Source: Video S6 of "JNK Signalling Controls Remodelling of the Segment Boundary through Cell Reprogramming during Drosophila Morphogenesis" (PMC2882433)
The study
The authors film dorsal closure in living Drosophila embryos, when the lateral epidermal leading edges converge and are sutured at the dorsal midline. They follow individual leading-edge cells near segment boundaries and test the effects of signalling pathways and tissue tension.

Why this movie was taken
It is a genetic test of the secreted signal Wingless (Wg). The embryo is ptc-gal4, UAS-wg; βcatenin-GFP, so Wg is overexpressed in the anterior compartment of each segment. βCatenin-GFP (white) is expressed ubiquitously and used to follow the cells. Green is added colouring, marking the putative most anterior cells of segments A2 to A6. Top panel: wider view with a red rectangle; bottom panel: apparently that region enlarged. Confocal time-lapse; the methods give projected stacks of 25 images (30 to 40 µm thick) every 5 min, but the file has only about 10 distinct frames. Printed clock: 0 to 170 min. The caption gives scale bars of 10 µm, but none is evident in the frames supplied.

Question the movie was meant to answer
How do leading-edge cells, including the green ones and their neighbours, behave during dorsal closure when Wg is overexpressed in the anterior compartment?

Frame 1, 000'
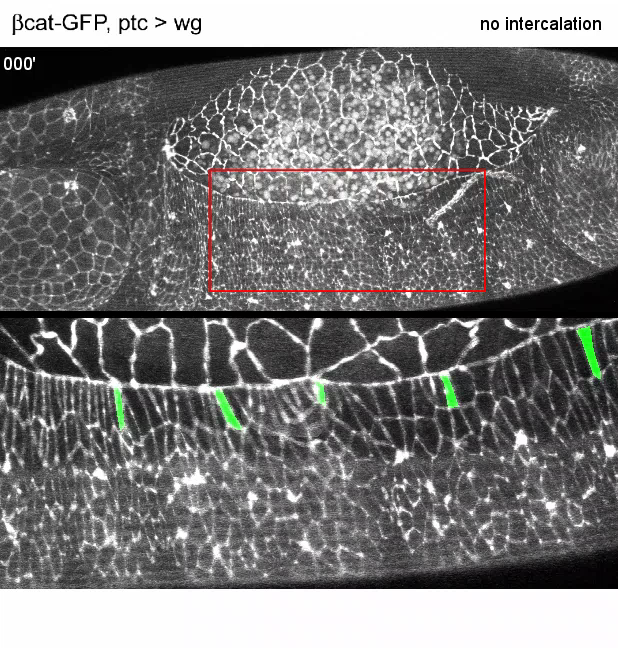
The embryo is in dorsal closure: two lateral epidermal sheets are being drawn over the amnioserosa, whose large, thin cells still cover a wide, eye-shaped dorsal gap above the yolk. In work on normal embryos, amnioserosa contraction and an actomyosin cable along the epidermal leading edge drive closure, with filopodia matching and zipping the two sides at the ends of the gap. βCatenin-GFP reports adherens junctions, so it outlines the cells but does not show the cable or tension directly.

The leading edge is already a smooth, continuous junctional line, consistent with a cable under tension. Most cells behind it are stretched dorsoventrally, while those around the middle marked cell are shorter and less orderly, so elongation is uneven.

Wild-type closure includes local rearrangements at segment boundaries, where some cells insert into the leading-edge row. Wg normally comes from a narrow stripe in each segment; ptc-gal4 broadens its source across the anterior compartment, testing whether patterned Wg signalling controls this behaviour. All five marked cells, the putative anterior cells of A2 to A6, now touch the amnioserosa. The printed "no intercalation" is the authors' conclusion; the test is whether new cells enter the row beside them.

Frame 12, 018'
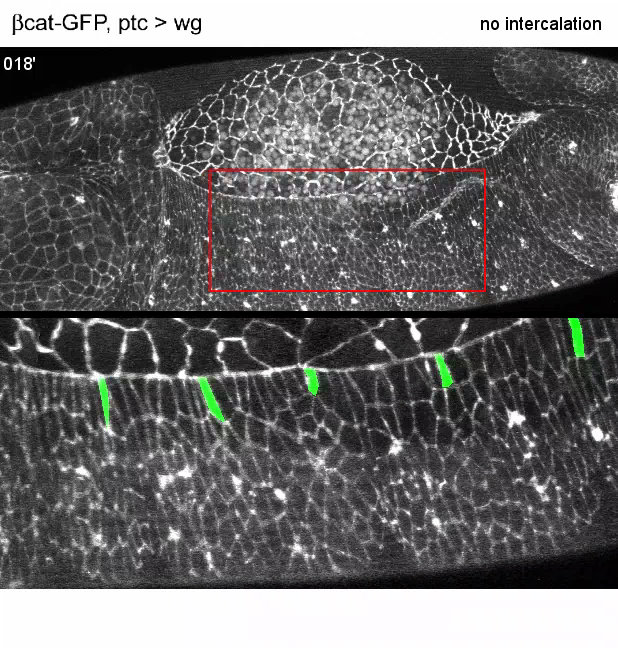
The two sheets are still closing slowly. The near leading edge has moved a little dorsally and the ends of the amnioserosa lie slightly closer together. Part of this may be the embryo rolling, since more of the far-side epidermis has come into view.

Leading-edge cells seem to be responding by changing shape rather than position. The middle marked cell becomes more than half as tall again and broader, although bright junctions hid part of it before, and the short, disordered cells on its anterior side now form clearer dorsoventral columns, so the lagging patch is catching up. The first marked cell has also lengthened. Amnioserosa contraction and the edge cable probably provide the pull, though junctional βcatenin cannot separate them.

All five marked cells keep their place at the edge. The spacing between them is nearly unchanged, and the first two remain beside the same amnioserosa junctions. No new cell is seen entering the row beside them, but 18 minutes is too short to rule out later intercalation.

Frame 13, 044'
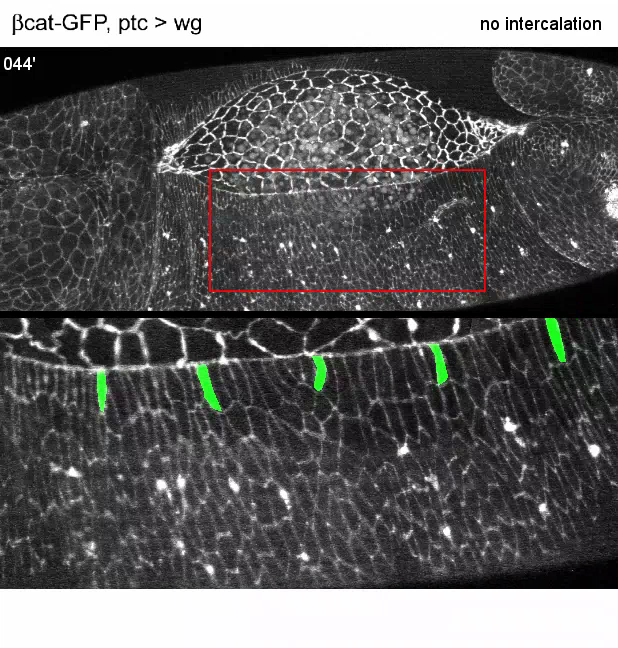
Closure is now clearly under way. The near leading edge has moved dorsally while the far edge has moved toward it, and rolling alone would carry both the same way. The amnioserosa cells look smaller and more tightly packed, especially at the ends of the gap, consistent with apical contraction helping to pull the epidermis.

The epidermis is stretching dorsoventrally, and the stretch now reaches farther from the edge. The third and fourth marked cells have lengthened, and rounded cells behind the fourth have become columns. The first marked cell looks shorter, so the response remains uneven.

The leading edge has shortened between the last three marked cells but not between the first three. Narrowing of the existing cells, perhaps by cable contraction, could explain this, although tilt may contribute. No cell visibly enters the row beside the marked cells, so the edge is advancing without evident intercalation so far.

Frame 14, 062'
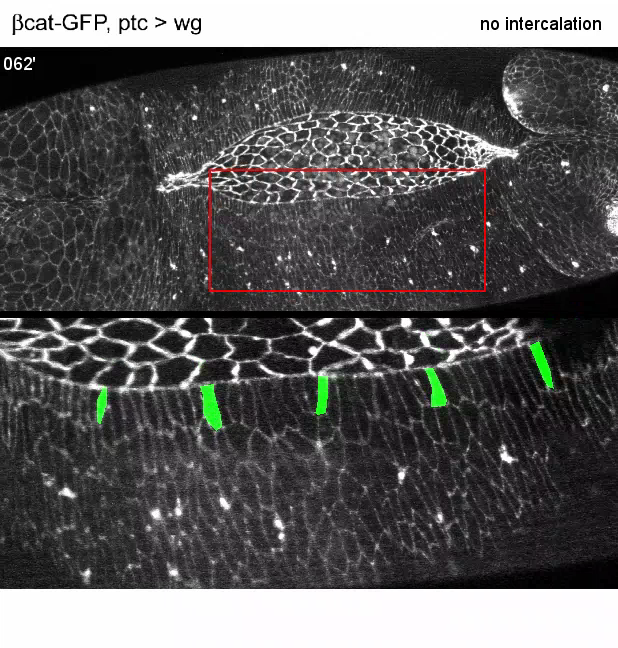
The epidermal sheets have kept converging. The gap is about a quarter narrower, although rolling has brought the far edge into a less tilted view, which should make it look wider. Rolling also explains why the near edge seems to retreat: the spots in the epidermis shift the same way.

The amnioserosa cells now have smaller apical outlines and heavier junctions, fitting continued apical contraction, although tilt and focus may sharpen them. At the end nearest the first marked cell, the open gap has tapered to a thin, bright strand, probably compacted amnioserosa where zipping is starting.

The middle marked cell has straightened and lengthened slightly, so the lagging cells are being drawn into columns. The edge again shortens between the last three marked cells, while the first two move slightly apart, so edge contraction remains uneven, with rolling perhaps contributing. All five still touch the amnioserosa, and no cell is seen entering the row beside them; closure is advancing without visible intercalation.

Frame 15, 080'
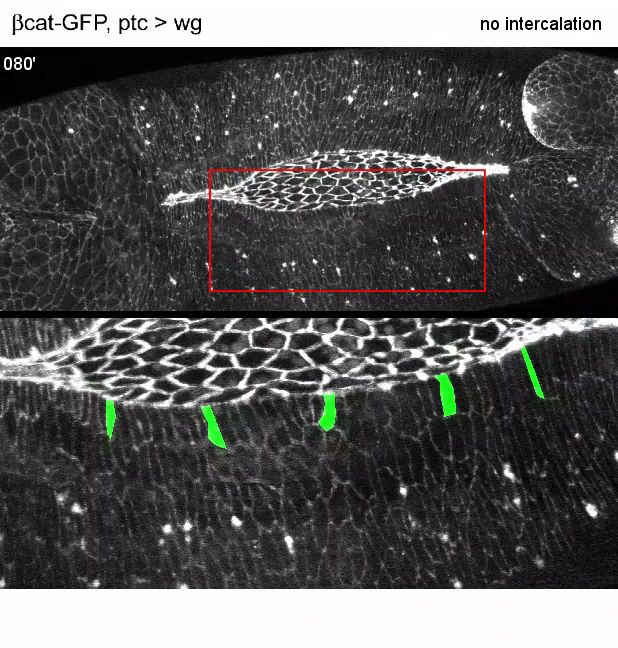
Closure keeps a steady pace: the open gap narrows by about as much as in the previous 18 minutes, which is now over a third of what was left. The far edge has swept toward the near one, which itself shifts slightly away along with the spots in its epidermis, so that shift is mainly rolling. The amnioserosa cells are smaller again, consistent with continued apical contraction. At both ends the amnioserosa is now squeezed into longer, dense junctional strands between nearly apposed epidermal sheets, probably as zipping advances, although a finished seam is not visible.

Leading-edge cells are responding according to position. The fifth marked cell, now beside a compacted strand, has become much thinner and slightly longer, and the edge between it and the fourth has shortened clearly. The second has narrowed at its contact with the amnioserosa, whereas the fourth has broadened there. The middle cell is bent again, so its straightening was not lasting. Spacing between the second and third grows slightly. Existing cells changing width could explain these differences; all five remain at the edge, and no newcomer is evident beside them.

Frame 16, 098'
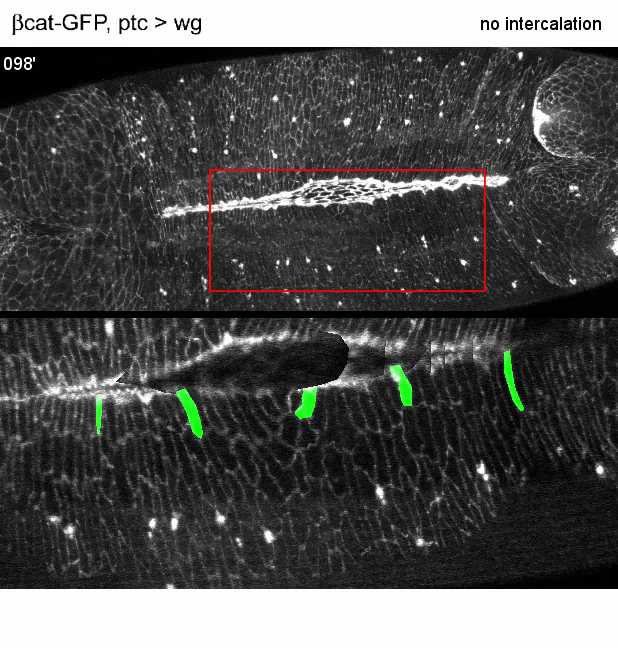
The two epidermal sheets are now close to meeting. The open gap narrows by about the same amount again, which this time halves it. Most of the visible movement is the far sheet sweeping across; rolling probably hides part of the near sheet's share, since between the second and fourth marked cells its edge still advances slightly past the spots in its own epidermis. Amnioserosa cells remain visible in the wider view, as small, flattened outlines between dense strands. These strands have lengthened inward while their outer ends barely moved, showing amnioserosa compacted between converging sheets rather than a confirmed zipped seam. The epidermal border has become toothed, perhaps because junctions are anchored unevenly as cable pull changes or protrusions engage; βcatenin cannot tell which. The amnioserosa-free space in the enlargement looks like image assembly, not tissue loss.

The first marked cell, now beside a strand, has become much thinner, and the edge between it and the second shortens by about a seventh. The second and fifth have lengthened, while the third is shorter and still bent. The fourth leans toward the third, shortening that interval and widening the one to the fifth. Uneven pull could explain this. No newcomer is evident beside the marked cells, though the assembled edge near the fourth is less certain.

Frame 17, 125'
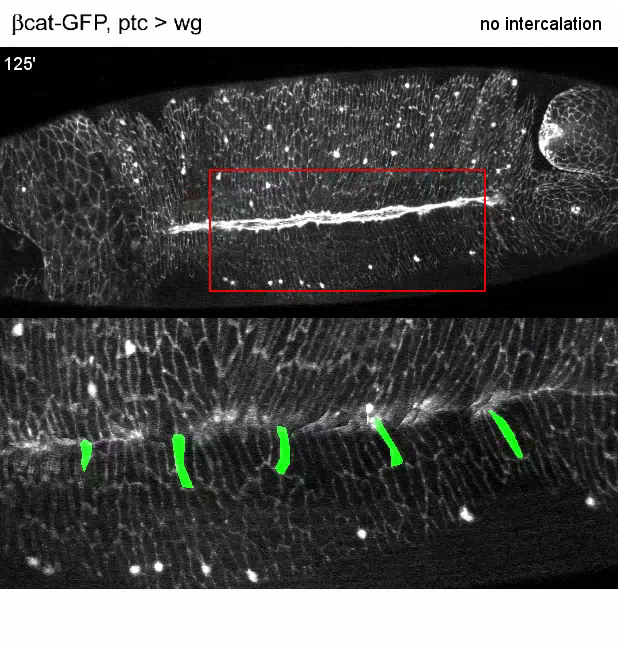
The two epidermal sheets have now almost met along the whole dorsal midline. In the wider view the last recognisable amnioserosa outlines have collapsed into dense, narrow strands. Near-side spots show more rolling, but the far sheet has moved farther the same way, so it is really converging on the near one. Beyond the fifth marked cell, the enlargement shows a single thin junctional line between the sheets, consistent with zipping. The bright strand persists there in the wider view, so compacted amnioserosa probably lies beneath, as in normal closure, where it is internalised and then degenerates (PMC12402285).

The third marked cell has lengthened and straightened, so the lagging middle has caught up; the second and fourth have lengthened too. The first has broadened again without changing length, and the fifth is shorter, perhaps relaxing as their region closes, although rolling also foreshortens this side. The second-to-third interval shrinks by nearly a fifth, arguing against net cell addition there. Its neighbours widen by about a tenth, but no newcomer is visible beside any marked cell; the assembled edge near the fourth and the 27-minute gap limit certainty.

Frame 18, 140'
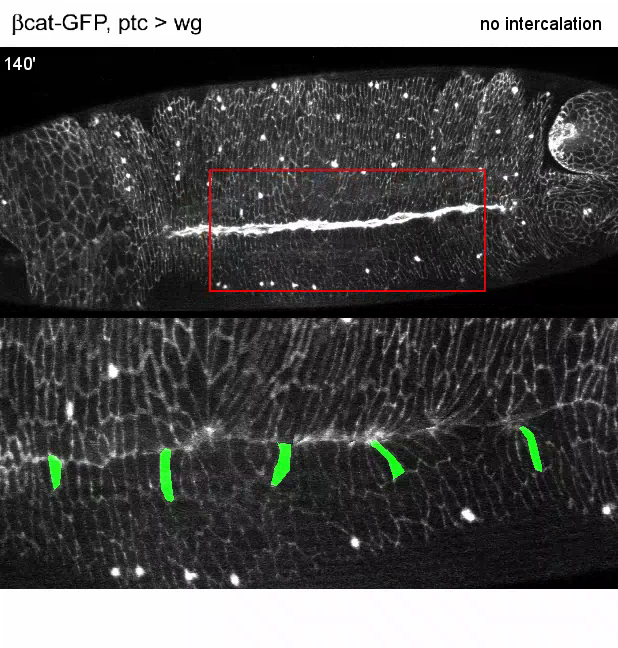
The two epidermal sheets have become apposed along nearly all of the marked stretch, and the remaining amnioserosa is being squeezed out of sight. The strand in the wider view has lost most of its split appearance. In the enlargement, blurred junctional folds have given way to thin lines between the second and third marked cells and between the fourth and fifth, consistent with suturing. Bright residue persists beside the third and fourth.

The seam is lengthening along the body axis: the first-to-fifth span grows by about 16%, while spots in the same epidermis spread by only about 6%. The growth is uneven, largest between the fourth and fifth cells, with the third-to-fourth interval slightly shorter. Existing cells may be widening as edge tension relaxes. The fifth, no longer leaning so far forward, is shorter, as are the second, third and fourth, though continued rolling foreshortens this side.

The second-to-third interval has re-expanded, so its earlier shrinkage is weak evidence against cell addition. No newcomer is clearly visible, but the large fourth-to-fifth widening and 15-minute gap leave some uncertainty.

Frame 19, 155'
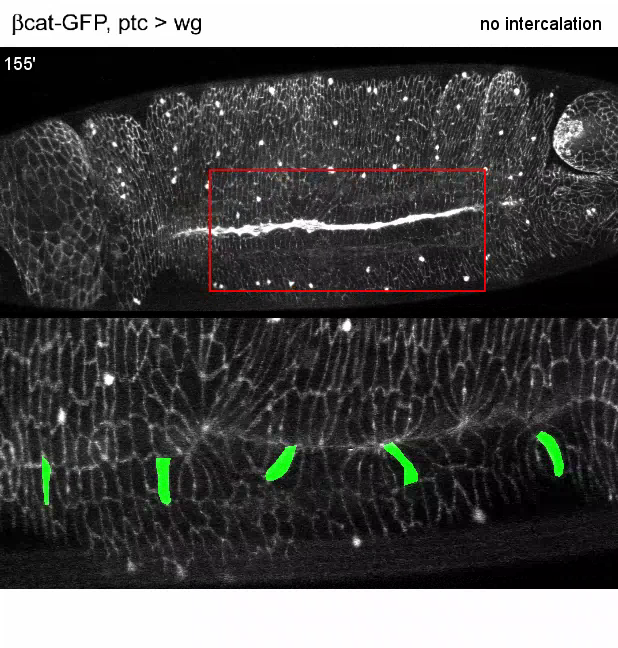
The epidermis is moving from closing to consolidating its seam. Between the third and fourth marked cells, the bright residue present at 140' has given way to a thin shared junctional line, consistent with the two edges now adhering directly. A hazy patch remains between the fourth and fifth. The strand persists in the wider view but fades beyond the fifth cell and at its head end, so compacted amnioserosa is probably sinking beneath the seam.

Leading-edge cells are still deformed. Far-side cells fan into two foci on the seam and neighbouring near-side cells bend around them, perhaps held by uneven residual tension. The first marked cell looks thinner and longer, although its outline overlaps the seam line, so its true length is uncertain. The third and fourth still slant.

The first-to-fifth span grows only about 6%, roughly matching the spread of spots in the near sheet, so this looks like general stretching. The fourth-to-fifth interval barely changes. No newcomer is evident in the row, but the fifth cell has curved and its tip now seems to end a little short of the seam, with its neighbours arching over it. Haze there leaves its contact unresolved.

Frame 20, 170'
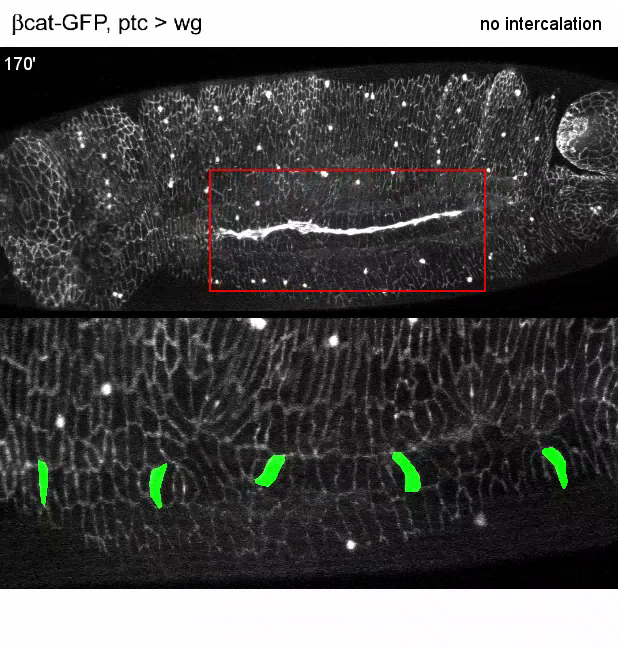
The embryo is finishing closure. In the wider view the dense strand, probably compacted amnioserosa, is about a fifth shorter, disappearing from both ends and more from the head end. This fits the remnant sinking out of the imaged depth as the epidermis seals above it, or beginning to degenerate, as amnioserosa normally does once internalised (PMC12402285). Large head cells also cover less area beside advancing trunk epidermis, possibly an effect of head involution.

The epidermis is relaxing around its seam. The two far-side foci lose their bright knots and their fans soften. That fits easing of uneven tension, but the strand runs directly beneath both foci, so losing its glow may explain part of the change. The third and fourth marked cells still slant, and the second now curves, so strain remains.

The first-to-fifth span barely changes, but the third-to-fourth interval widens by over a tenth as the third cell shifts toward the second. Local stretching or cell widening could explain this. No newcomer is evident. The first four marked cells remain on the seam; the fifth lies just beside it, its tip apparently still short of the midline. This is consistent with closure without intercalation under broadened Wg. The sparse frames and absence of a control embryo limit that reading.

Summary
Dorsal closure draws two epidermal sheets over the amnioserosa and joins them at the dorsal midline. In other work, amnioserosa contraction and an actomyosin cable along the leading edge supply the pull. Here βcatenin-GFP shows only the junctions. At 000' the amnioserosa is wide and the edge smooth, but a patch around the third marked cell is short and disordered. By 044' amnioserosa cells are shrinking and the epidermis is stretching dorsoventrally. The ends of the gap compact into dense strands from 062'. From 044' to 098' the gap narrows by a similar amount every 18 minutes, a steady pace, until only a narrow slit remains and the border is toothed. The sheets nearly meet by 125'. From 140' thin shared junctional lines replace the folds, consistent with suturing. By 170' the seam is nearly complete, while a shortening strand, probably compacted amnioserosa, fades from its ends. Leading-edge cells respond mainly by lengthening, narrowing, bending and later broadening, with no visible exchange of neighbours.

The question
With Wg broadened across the anterior compartment, closure still proceeds. The five marked cells stay at the leading edge and then at or beside the seam, and no new cell is seen entering the row beside them. Between the first and second, the row holds about seven or eight cells both early and late. Intervals change unevenly, but widening or narrowing of existing cells could explain this. In the paper's wild-type close-up (Video S2), two cells insert beside the mixer cell while the amnioserosa is still wide open and stay there, and in its JNKK movie (Video S5) inserted cells are obvious.

The movie answers the question partly. Frames from 000' to 080' support it best, because the edge is continuous and the stage overlaps that of wild-type insertion. At 098' the assembled enlargement obscures the edge near the fourth cell, and the wide gaps from 098' to 140' could hide a late rearrangement, especially between the fourth and fifth. The fifth cell's contact with the seam is unclear from 155'. One embryo, without visible Wg or compartment markers, cannot show that broadened Wg prevents intercalation.

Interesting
1. The marked edge seems to shorten, then lengthen. The first-to-fifth span falls by about an eighth from 000' to 098', then grows by about a quarter by 170'. From 125' on, spots in the same sheet spread by only about half as much. Cable tension may drop as the sheets join. Confidence is moderate, because rolling and general stretching contribute. Myosin imaging and laser cuts before and after contact would test this.

2. Far-side cells fan into two foci on the seam (clearest at 140' and 155'), and their bright knots are lost by 170'. These may be sites of uneven tension, of attachment to the compacted strand beneath, or of imperfect matching between sides. Inserting cells also form a fan in Video S5, so insertion on the unmarked far side is not excluded. The pattern is clear, its cause a guess. Segment markers on both sides, local laser cuts and control embryos would separate these.

3. The short, disordered patch around the third marked cell becomes columnar by 125', so early disorder does not block closure. Wg normally helps leading-edge cells polarise and elongate (PMC5344535), so this may be locally delayed polarisation. Confidence that it catches up is fairly high, but a link to the Wg overexpression is uncertain. Comparing several ptc>wg and control embryos with actin and planar-polarity reporters would test it.

4. The strand is still bright 45 minutes after the sheets nearly meet, whereas in the wild-type movie (Video S1) only a faint trace remains within about half an hour of the last slit. Removal of the amnioserosa may be slower here, but different imaging depth or display could explain it. Matched stacks of both genotypes would decide.

